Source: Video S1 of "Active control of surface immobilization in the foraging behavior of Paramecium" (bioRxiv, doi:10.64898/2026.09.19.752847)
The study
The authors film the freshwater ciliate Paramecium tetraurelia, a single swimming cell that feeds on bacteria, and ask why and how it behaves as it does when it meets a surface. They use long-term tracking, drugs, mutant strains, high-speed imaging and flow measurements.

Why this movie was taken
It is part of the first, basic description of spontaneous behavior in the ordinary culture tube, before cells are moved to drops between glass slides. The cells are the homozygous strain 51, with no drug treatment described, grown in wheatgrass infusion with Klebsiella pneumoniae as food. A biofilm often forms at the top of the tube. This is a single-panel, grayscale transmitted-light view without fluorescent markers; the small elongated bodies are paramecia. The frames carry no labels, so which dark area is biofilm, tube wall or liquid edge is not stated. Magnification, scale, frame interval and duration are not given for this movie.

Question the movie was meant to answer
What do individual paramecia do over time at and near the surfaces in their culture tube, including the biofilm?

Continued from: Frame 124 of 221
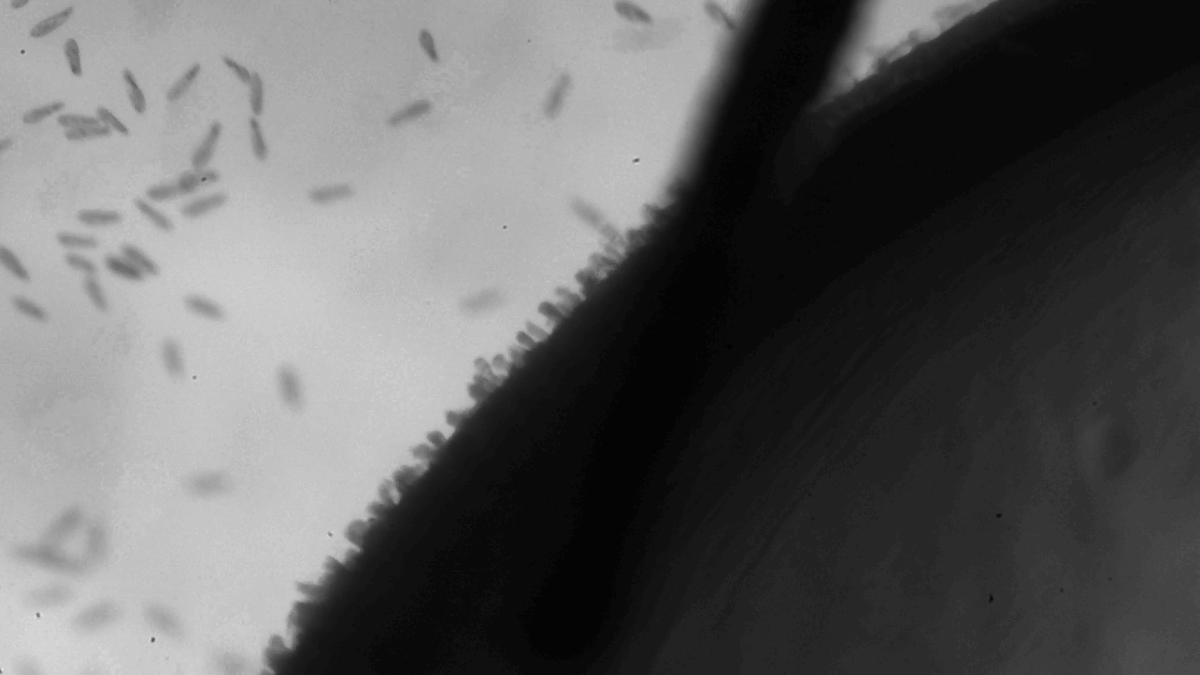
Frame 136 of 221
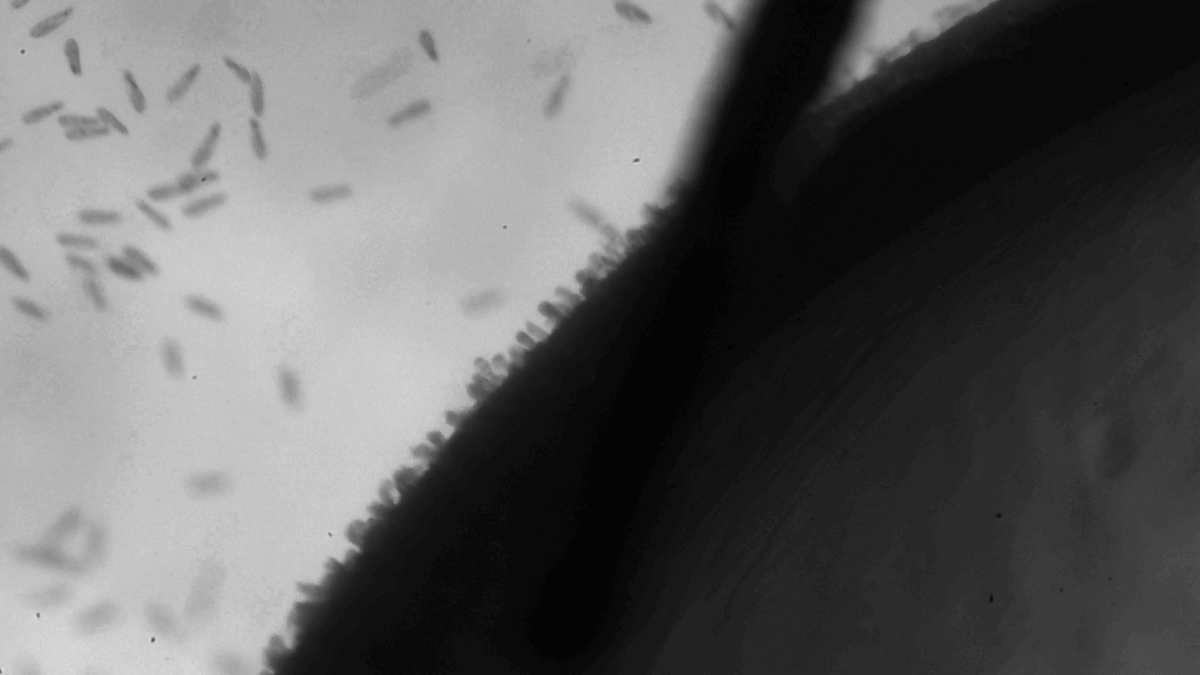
The system now shows two behaviors side by side: cells at rest, and swimmers passing at another depth. The strongly defocused cell from the last interval glides on past the sharply focused resting cell and covers about two body lengths, without visibly stopping, backing or turning sharply. A second blurred cell crosses near another resting cell farther along the group, and a fainter body, probably a third, drifts in beside the blurred resting cells near the lower fringe. Their continued progress favors a forward ciliary beat over passive drift, at least for the first two, although a current remains possible.

Neither neighbor moves as they pass, and the fringe holds too. Because the swimmers are so out of focus, they probably never touch the surface where the others rest, so this does not test whether contact makes a cell stop. It does suggest that free cells share the liquid with the resting population, and that the resting state is not set by general conditions in the medium alone.

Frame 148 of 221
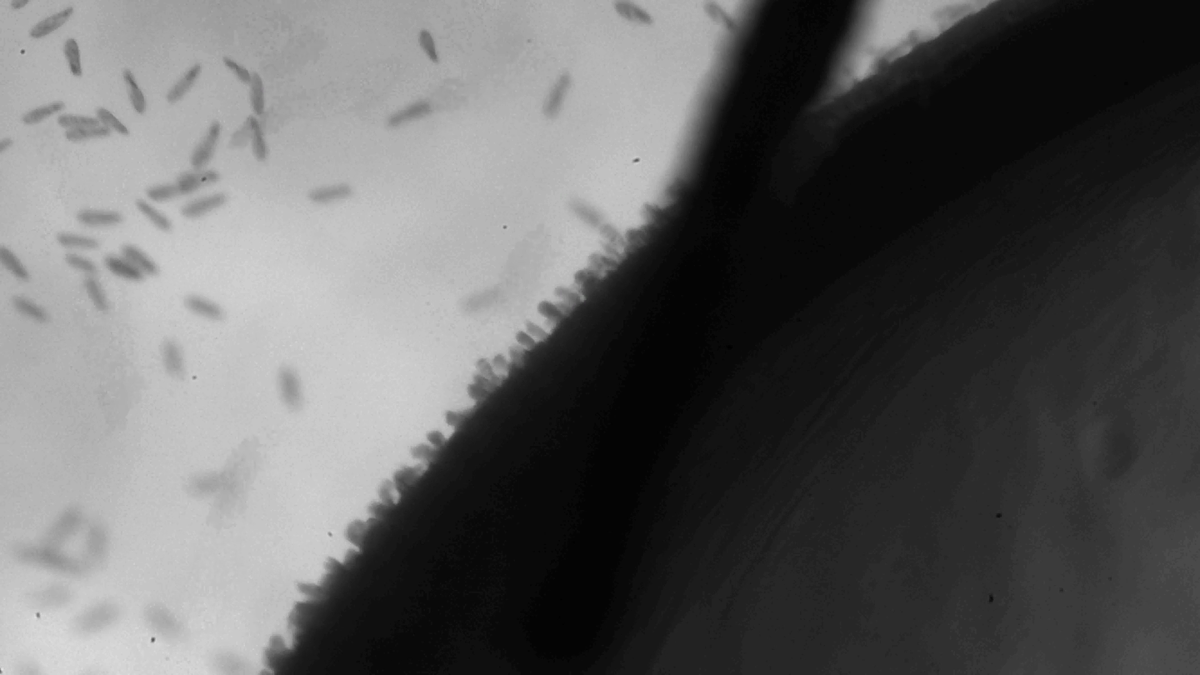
Free swimmers keep moving through the liquid while the resting population holds. The two blurred cells seen earlier each advance another two to three body lengths along similar paths. The leading one passes over the end of a resting pair, and the second reaches the sharply focused resting cell without slowing. The faint third body proves to be a real swimmer, travelling along the lower fringe past a blurred resting cell. Two more faint cells appear, one gliding along the fringe and another heading the opposite way beside the main group.

These divergent headings argue against one uniform current, so most are probably propelled by forward-beating cilia. A shared local flow could still carry the first two. None visibly backs up or turns sharply.

The new fringe swimmer emerges beside settled cells, but its blur suggests it passed at another depth rather than detached. No settled cell is seen leaving. Resting therefore persists amid passing traffic, as expected if each cell's own contact with the surface maintains it.

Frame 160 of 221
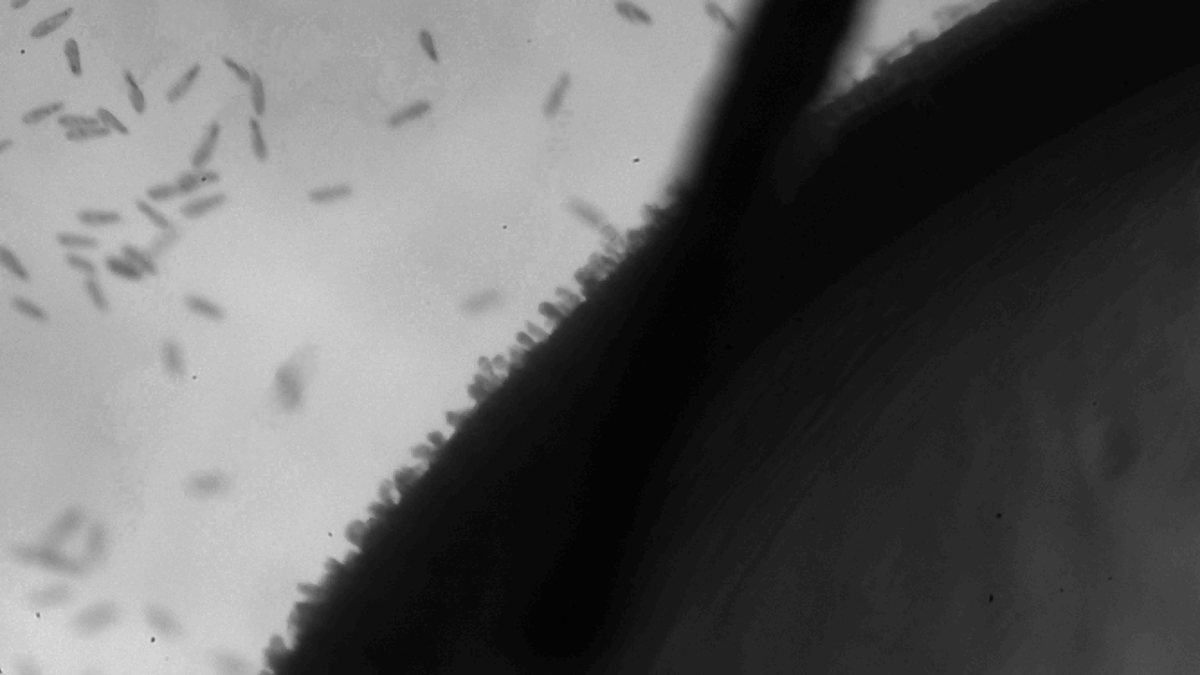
Swimmers cross the resting groups without joining them. The leading blurred cell, which had just passed over the end of a resting pair, swims on for about three body lengths, through the crowded cluster to a dark touching pair. The swimmer near the lower fringe goes almost the opposite way, about two and a half body lengths, and is now passing over a blurred resting cell. Both keep their long axis along the path, and neither visibly stops, backs up or turns sharply. Opposite headings with aligned bodies make one shared current unlikely and favor forward-beating cilia, although a recirculating flow is not excluded. The cell that began beside the dark bar fades out of focus over the resting cell it had reached, so whether it passed on or stayed at another depth is unclear.

The two tracked swimmers are blurred, so they probably pass at another depth and receive no contact signal that could still their cilia or trigger reversal. The resting cells beneath do not shift, and no fringe cell leaves, though a few fringe bodies near the bar begin to change angle slightly.

If these swimmers move at typical *Paramecium* speeds, roughly a millimeter per second, the rest seen so far may span only several seconds. That supports stable attachment, but says little about its full duration.

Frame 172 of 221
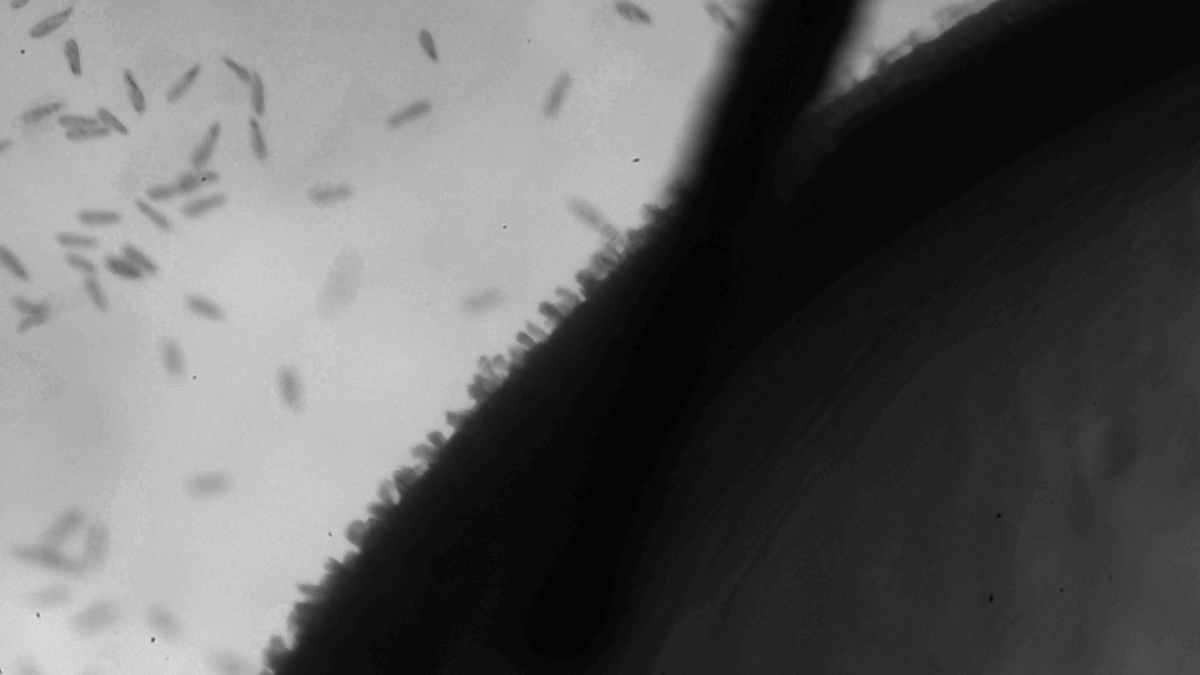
The two swimmers are moving through the liquid in depth as well as across it, while the resting cells hold on. The leading one leaves the dark touching pair, passes another resting cell and now crosses a third at an angle, about three body lengths in all. It starts faint and ends almost as sharp as the cells beneath, so it has probably come closer to their level. In the second half its apparent speed falls by about a third and its heading begins to bend. Partial depolarization, or drag and deflection near the surface, could do both, but swimming partly along the line of sight would also slow its apparent motion. It does not back up, and contact cannot be confirmed.

The opposite swimmer clears the blurred resting cell and travels a little over two body lengths, growing broader and fainter as it moves farther out of focus. The cell it uncovers has not shifted, nor has the pair, so close passage disturbs neither. A few fringe bodies near the dark bar slowly change angle by less than a body length, so fringe cells are not rigidly fixed. Whether the sharpening swimmer will attach is the test ahead.

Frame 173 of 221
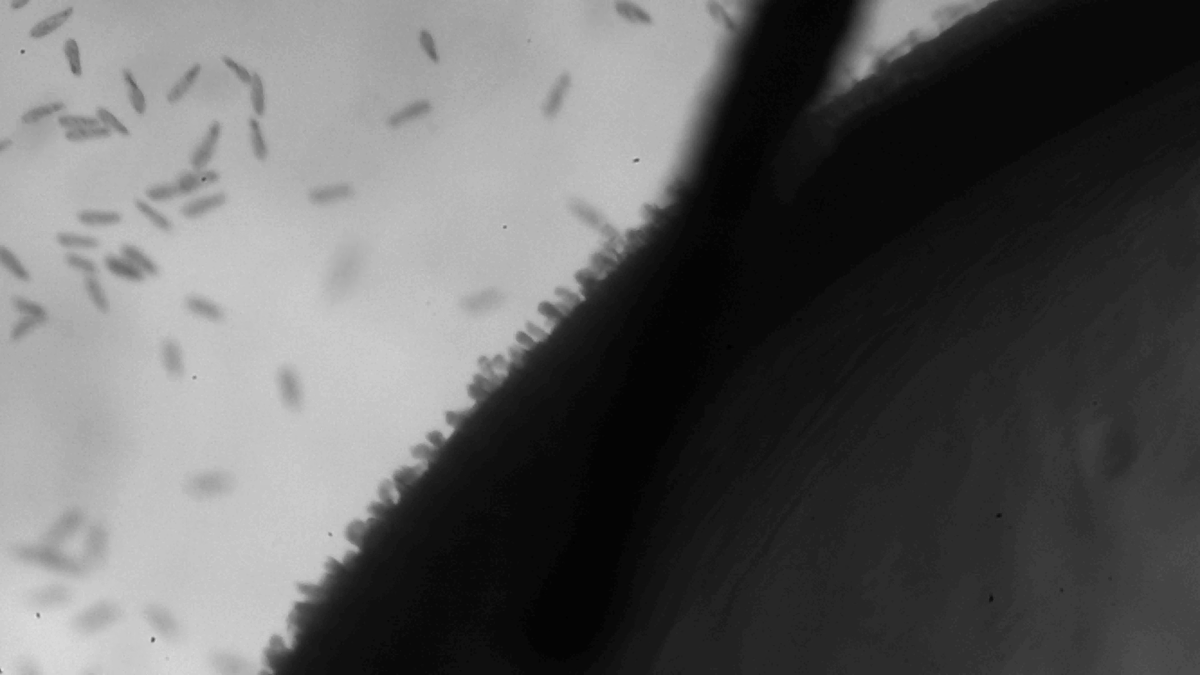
The swimmer that had come up to the resting cells' level is still moving forward, so it has not attached. In this one-frame step it slides roughly a fifth of a body length past the cell it was crossing, and the two now form a clear V, overlapping only at one end. Its advance along its own long axis, with no backing or turn, suggests that its cilia are still beating forward. One frame is too short to exclude a delayed avoiding reaction or later settling. The crossed cell keeps its angle and place, so it was either not pushed or is held firmly enough to resist.

The strongly defocused opposite swimmer also moves on by a fraction of a body length, as expected of a free cell well away from the resting surface. The other resting cells and the fringe do not visibly change, so the step adds little to how long rest lasts.

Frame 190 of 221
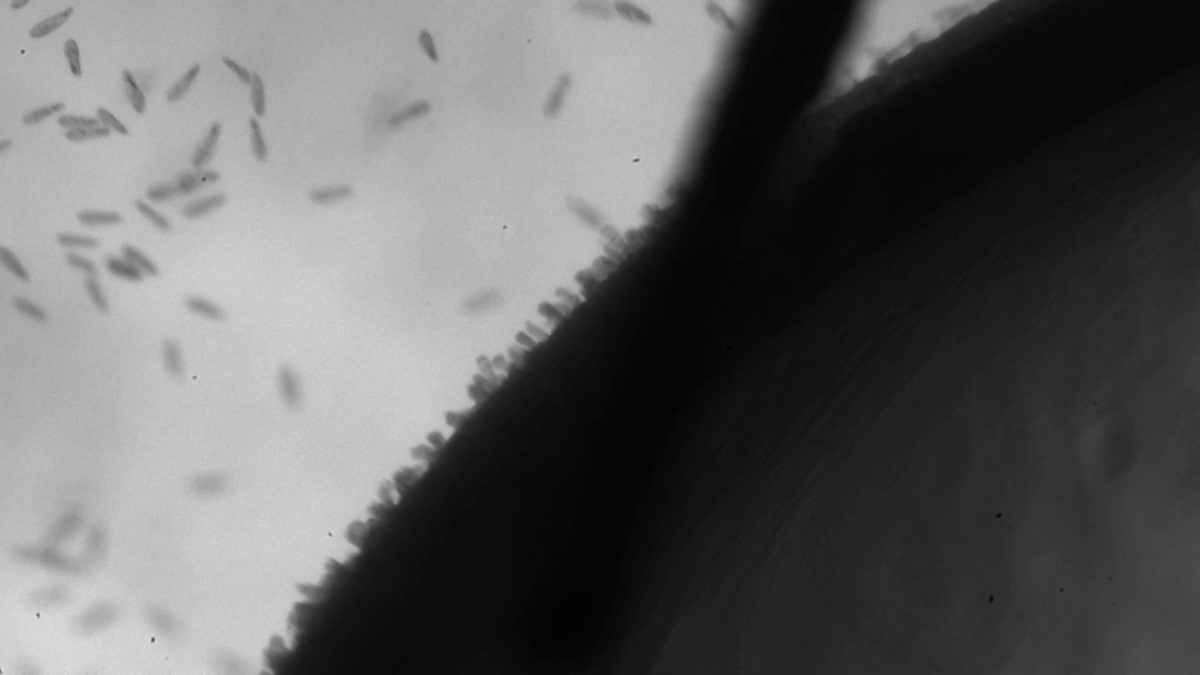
The swimmer that had come up to the resting cells' level does not attach. It moves on along its own long axis clear of the cell it was crossing and leaves the field early in the interval, its course bending gently but with no visible pause or backing. Its cilia therefore probably kept beating forward, and approaching a resting cell, even at nearly the same depth, was not enough to stop it or to trigger a full reversal. A gentle deflection of this kind is what paramecia usually show on meeting an obstacle, since only about a tenth of such contacts trigger backing [PMC10206458], but whether it touched the surface or that neighbor is still unknown. The neighbor stays in place at the same angle.

The strongly defocused swimmer covers about three and a half body lengths at a fairly steady pace and is now passing beside another resting cell. A similarly blurred cell glides slowly through the upper group, and a third enters from the field edge on the side toward the dark bar. Their blur again suggests passage at another depth.

No resting or fringe cell visibly leaves, although a few fringe bodies near the bar go on slowly changing angle. Over this stretch no swimmer is seen to start resting and no resting cell to start swimming, so what triggers attachment remains unresolved.

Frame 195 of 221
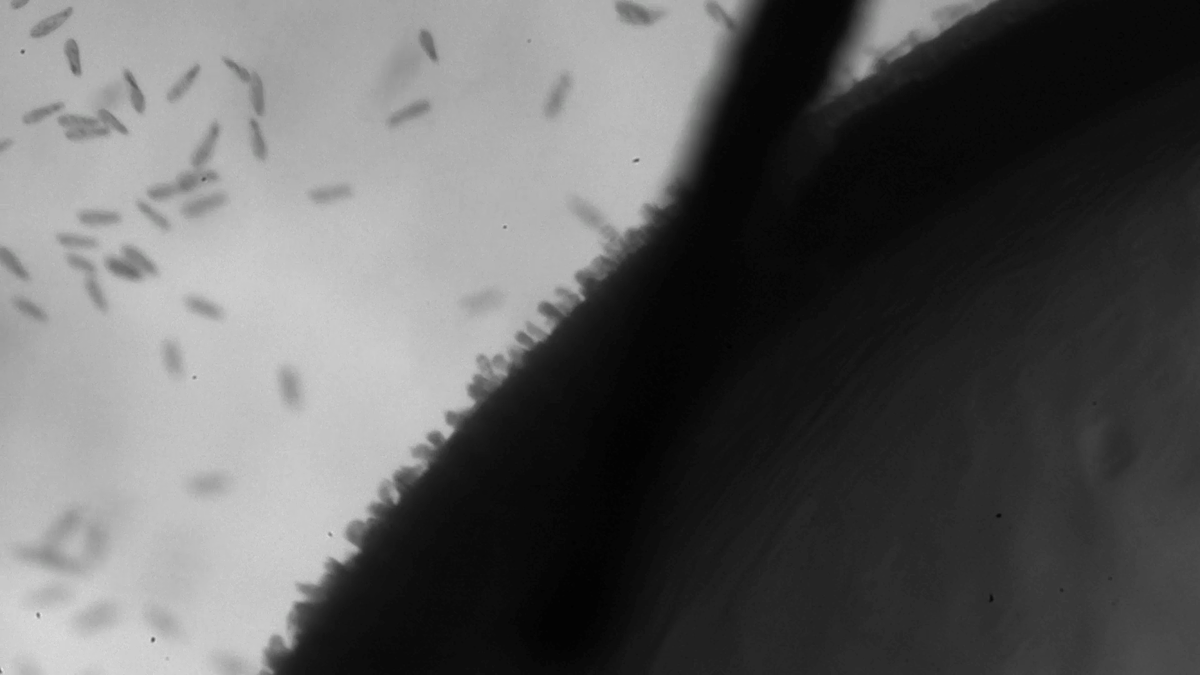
The free swimmers keep up forward propulsion, and none joins the resting cells or visibly backs away. Three blurred cells each travel about one body length. One clears the end of a resting cell and moves toward another, its outline stretching along its path as expected of a self-propelled cell. A second crosses a sharply focused resting cell in the upper group and comes out on the far side. A third, near the dark bar, reaches a resting cell and now overlaps it.

The differing headings again argue against a single current carrying them. The crossed cell keeps its place and angle. The swimmers' blur suggests they pass at another depth, so no contact signal to stop or reverse their cilia need have arisen. Only the overlap near the bar is unresolved, because that swimmer could still stop or pass on.

The other resting cells and the fringe do not change. This short interval extends their persistence without revealing what starts or ends it.

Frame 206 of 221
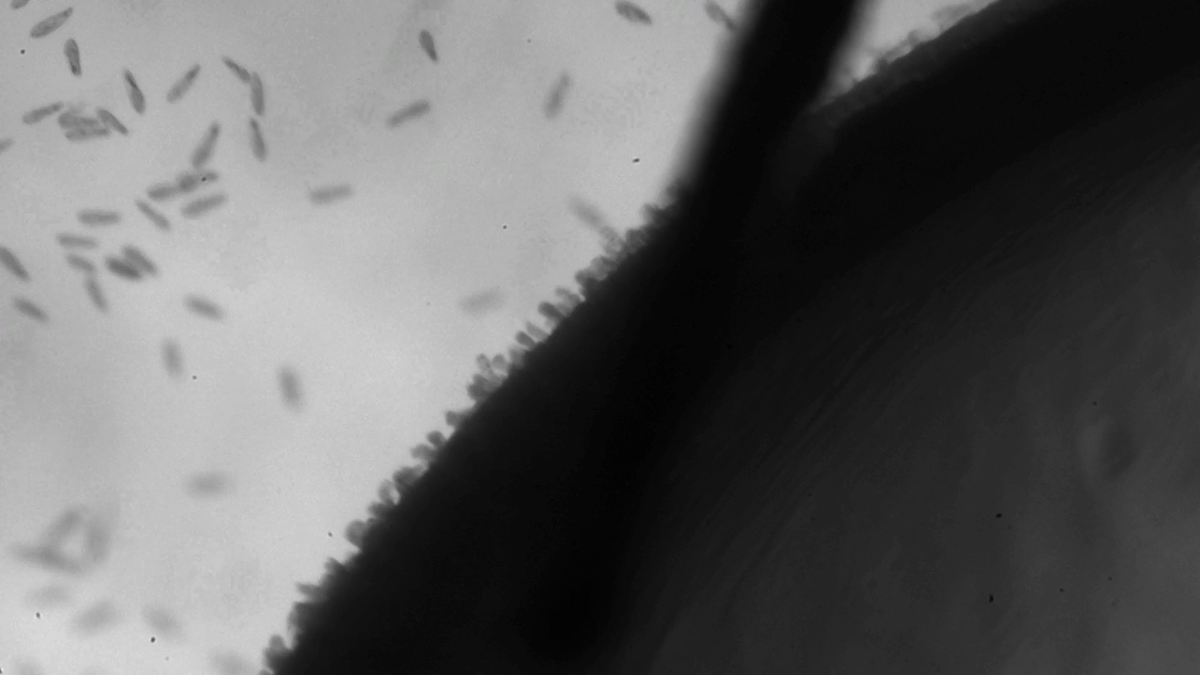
The free cells continue forward past the resting ones, and the overlap near the dark bar is now resolved: that swimmer passes the resting cell and goes on toward the bar, leaving the resting cell in the same place. It did not stop or visibly back up, so nearness to a resting cell again probably triggered neither attachment nor a full ciliary reversal.

The most defocused swimmer crosses the next resting cell at a steady pace and leaves the field, as expected of a cell that keeps its forward beat. The swimmer in the upper group travels about a body length and now appears to overlap a touching cluster. That is slower than in the last interval, so its thrust may have weakened, or part of its motion may be along the line of sight. Its blur leaves contact unproven, and only persistence could show attachment.

No resting or fringe cell visibly leaves or turns. Their hold remains stable while traffic passes, but the trigger for entering rest is still unseen.

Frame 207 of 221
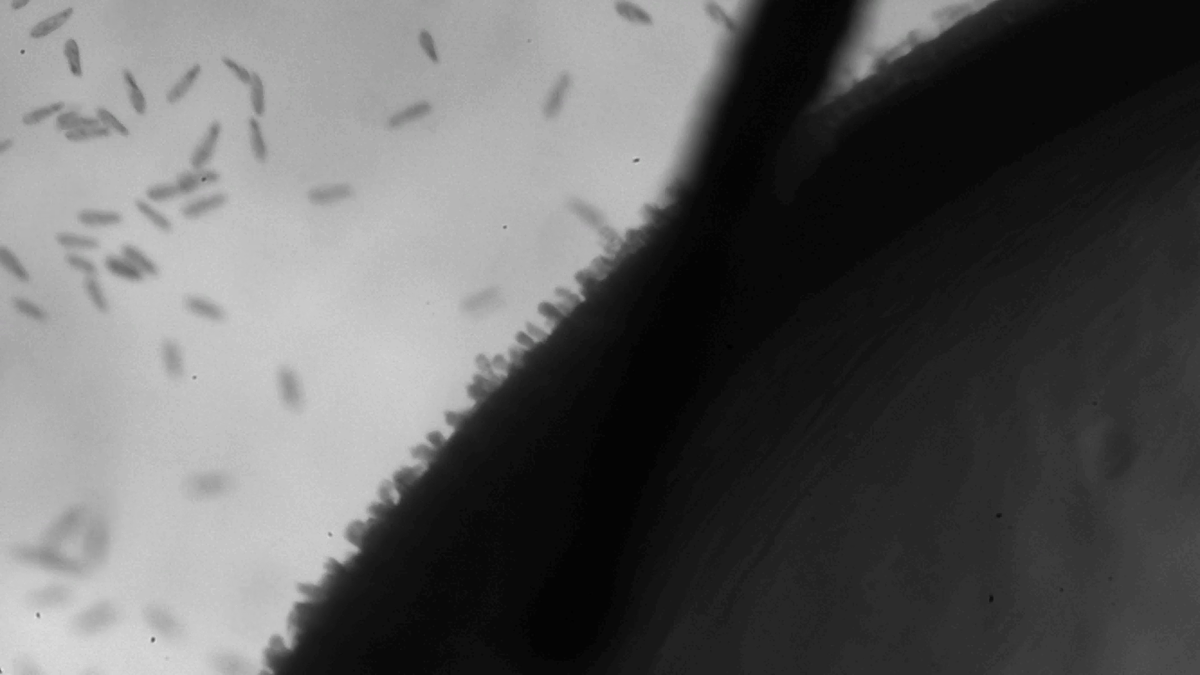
The system does not visibly change over this single-frame step. The isolated, touching and fringe paramecia all keep their positions and angles, and none leaves the surface or backs into the liquid.

The faint, blurred body overlapping the upper touching cluster, probably the swimmer that had slowed there, barely shifts. That fits either weaker forward ciliary thrust or swimming partly toward or away from the viewer. It could also be the start of rest, but earlier swimmers also moved only a fraction of a body length in one frame, so the step cannot separate these. Its blur still places it at a different depth from the cells it overlaps, which makes shared contact with their surface doubtful. Only holding its place over many more frames would show attachment, and the cluster beneath gives no sign of being pushed.

